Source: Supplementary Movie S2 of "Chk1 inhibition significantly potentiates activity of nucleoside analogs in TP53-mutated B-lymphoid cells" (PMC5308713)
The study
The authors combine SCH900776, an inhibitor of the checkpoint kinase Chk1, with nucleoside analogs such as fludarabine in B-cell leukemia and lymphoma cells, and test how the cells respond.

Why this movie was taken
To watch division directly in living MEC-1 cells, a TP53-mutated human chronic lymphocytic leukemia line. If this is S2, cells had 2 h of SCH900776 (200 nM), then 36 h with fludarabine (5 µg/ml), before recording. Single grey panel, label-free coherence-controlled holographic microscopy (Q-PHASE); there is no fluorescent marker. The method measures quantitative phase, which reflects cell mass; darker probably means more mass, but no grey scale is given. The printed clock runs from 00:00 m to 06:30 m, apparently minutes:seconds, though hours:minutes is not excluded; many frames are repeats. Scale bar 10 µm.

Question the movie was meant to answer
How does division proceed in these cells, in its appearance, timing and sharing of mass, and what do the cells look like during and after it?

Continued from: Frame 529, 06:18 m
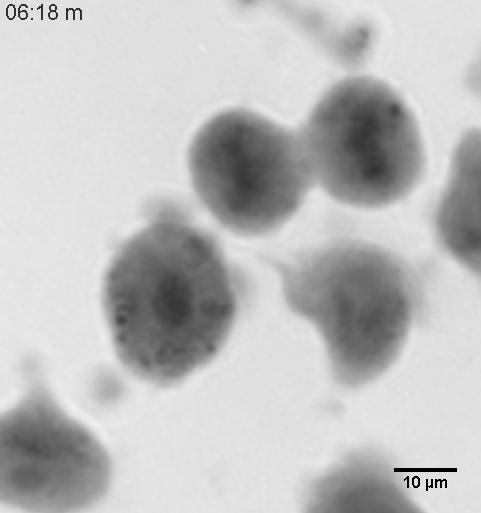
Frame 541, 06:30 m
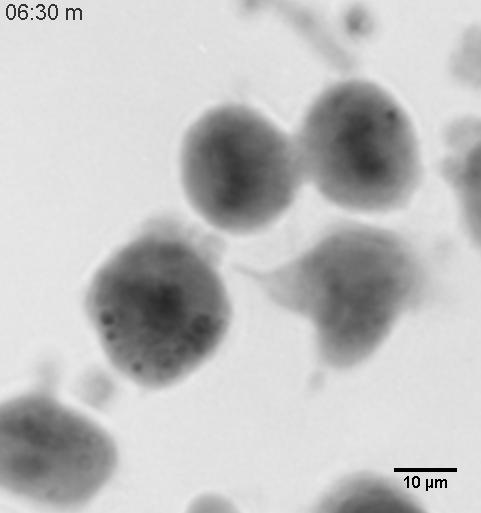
The dividing cell is continuing cytokinesis, probably as its actomyosin ring constricts. Its waist narrows from about half to roughly two-fifths of the daughters' width, while the daughters stay rounded. They share the mass almost equally: dividing the cell's summed density at the waist gives about 49 to 50 percent on one side and 50 to 51 on the other, close to the accuracy of the measurement. Both chromosome sets remain dense, without a clear nuclear envelope. The dot in the right daughter persists, unresolved as droplet or stray chromatin. At the last clock reading, a cytoplasmic bridge remains about 90 seconds after furrowing began, so neither abscission nor the daughters' fate has been seen.

The granular cell blebs toward the dividing cell from about 06:24. Its granules gather on one flank, and dense material appears beside its nucleolus-like body, perhaps through nuclear turning or cytoplasmic thickening. The cell to its right draws in its blunt lower lobe while extending a thin corner toward it and spreading toward the right daughter, probably by actin-driven remodelling. The far-right cell loses one large bleb by 06:24, then produces several smaller ones. This blebbing alone does not establish apoptosis.

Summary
A dividing MEC-1 cell aligns its chromosomes on a spindle, separates the sister sets and cleaves its cytoplasm into two nearly equal halves. The cell starts round (00:00). A sharp dense plate is present from about 00:39 and is labelled metaphase by the authors at 01:07. From about 02:12 the plate widens along the spindle axis without returning, most likely the start of anaphase. Two masses become distinct by about 03:40 and part steadily, from 5 µm to about 11 µm by 05:35, when the authors label two sister sets. The cell lengthens along the spindle from about 03:45, paired dips appear by 04:59 and clear furrows by 05:19. By 06:30 two rounded daughters remain joined by a bridge about two-fifths of their width, so abscission was not seen.

The neighbours stay apparently non-mitotic. One with two nucleoli crawls on thin sheets, with its nucleus following, and forms and breaks adhesions. Others repeatedly bleb, refill the blebs with denser cytoplasm and change polarity, probably through cortical contraction. None visibly dies.

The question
The movie answers most of it, as a standard division. The recording is most likely the untreated reference, since the companion movie, whose cell blebs violently after a putative metaphase plate, fits the paper's treated, aberrant mitosis. No frame states the treatment.

Timing: about 95 seconds of sharp plate, 2.5 minutes from the first widening to furrowing, and another 90 seconds to a two-fifths bridge. Minutes:seconds fits best. The sets part at about 3 µm per minute, near what human spindles do (RPE-1 spindle elongation is 2.4 µm per minute, PMC8098747), and neighbours crawl at lymphoid speeds. If the units were minutes, both would be about sixty times slower. Furrowing and blebbing are brisk even in seconds, so a true interval of a few seconds per unit is possible.

Sharing: the summed density divides about 49 to 50 percent against 50 to 51, and the cell's total stays constant within about 4 percent. The cell is about 14 to 15 µm wide before anaphase; the printed bar is probably mis-scaled. Later fate is unseen, and one cell gives no rate for the population.

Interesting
1. The plate appears to dissolve at 02:12, but it is really splitting. A straight line through the later separation of the two masses runs back to zero at about 02:05 to 02:20, where the widening begins. Anaphase can thus start almost a minute and a half before two sets can be told apart in a thick cell. I am fairly sure; a tilting plate could contribute at first. An H2B marker would settle it.

2. A dense dot sits at one part of the dividing cell's cortex from 00:00 to 06:30 and ends in one daughter. If it is one body, it was not created by this anaphase. It could be a droplet inherited by one daughter or a never-aligned chromosome. It blurs between about 02:55 and 03:50, so continuity is likely but not proven; lipid and DNA dyes would test it.

3. If this culture is untreated, blebbing and repolarisation belong to the normal behaviour of these cells: MEC-1 cells are known to migrate in an amoeboid way with a uropod (PMC9763939). One bleb here swells within about 4 seconds and is gone some 12 seconds later. Blebbing alone would then be a poor sign of drug damage; persistent, crowded blebs as in the companion movie differ in kind. Annexin V and ROCK inhibition would separate the two.

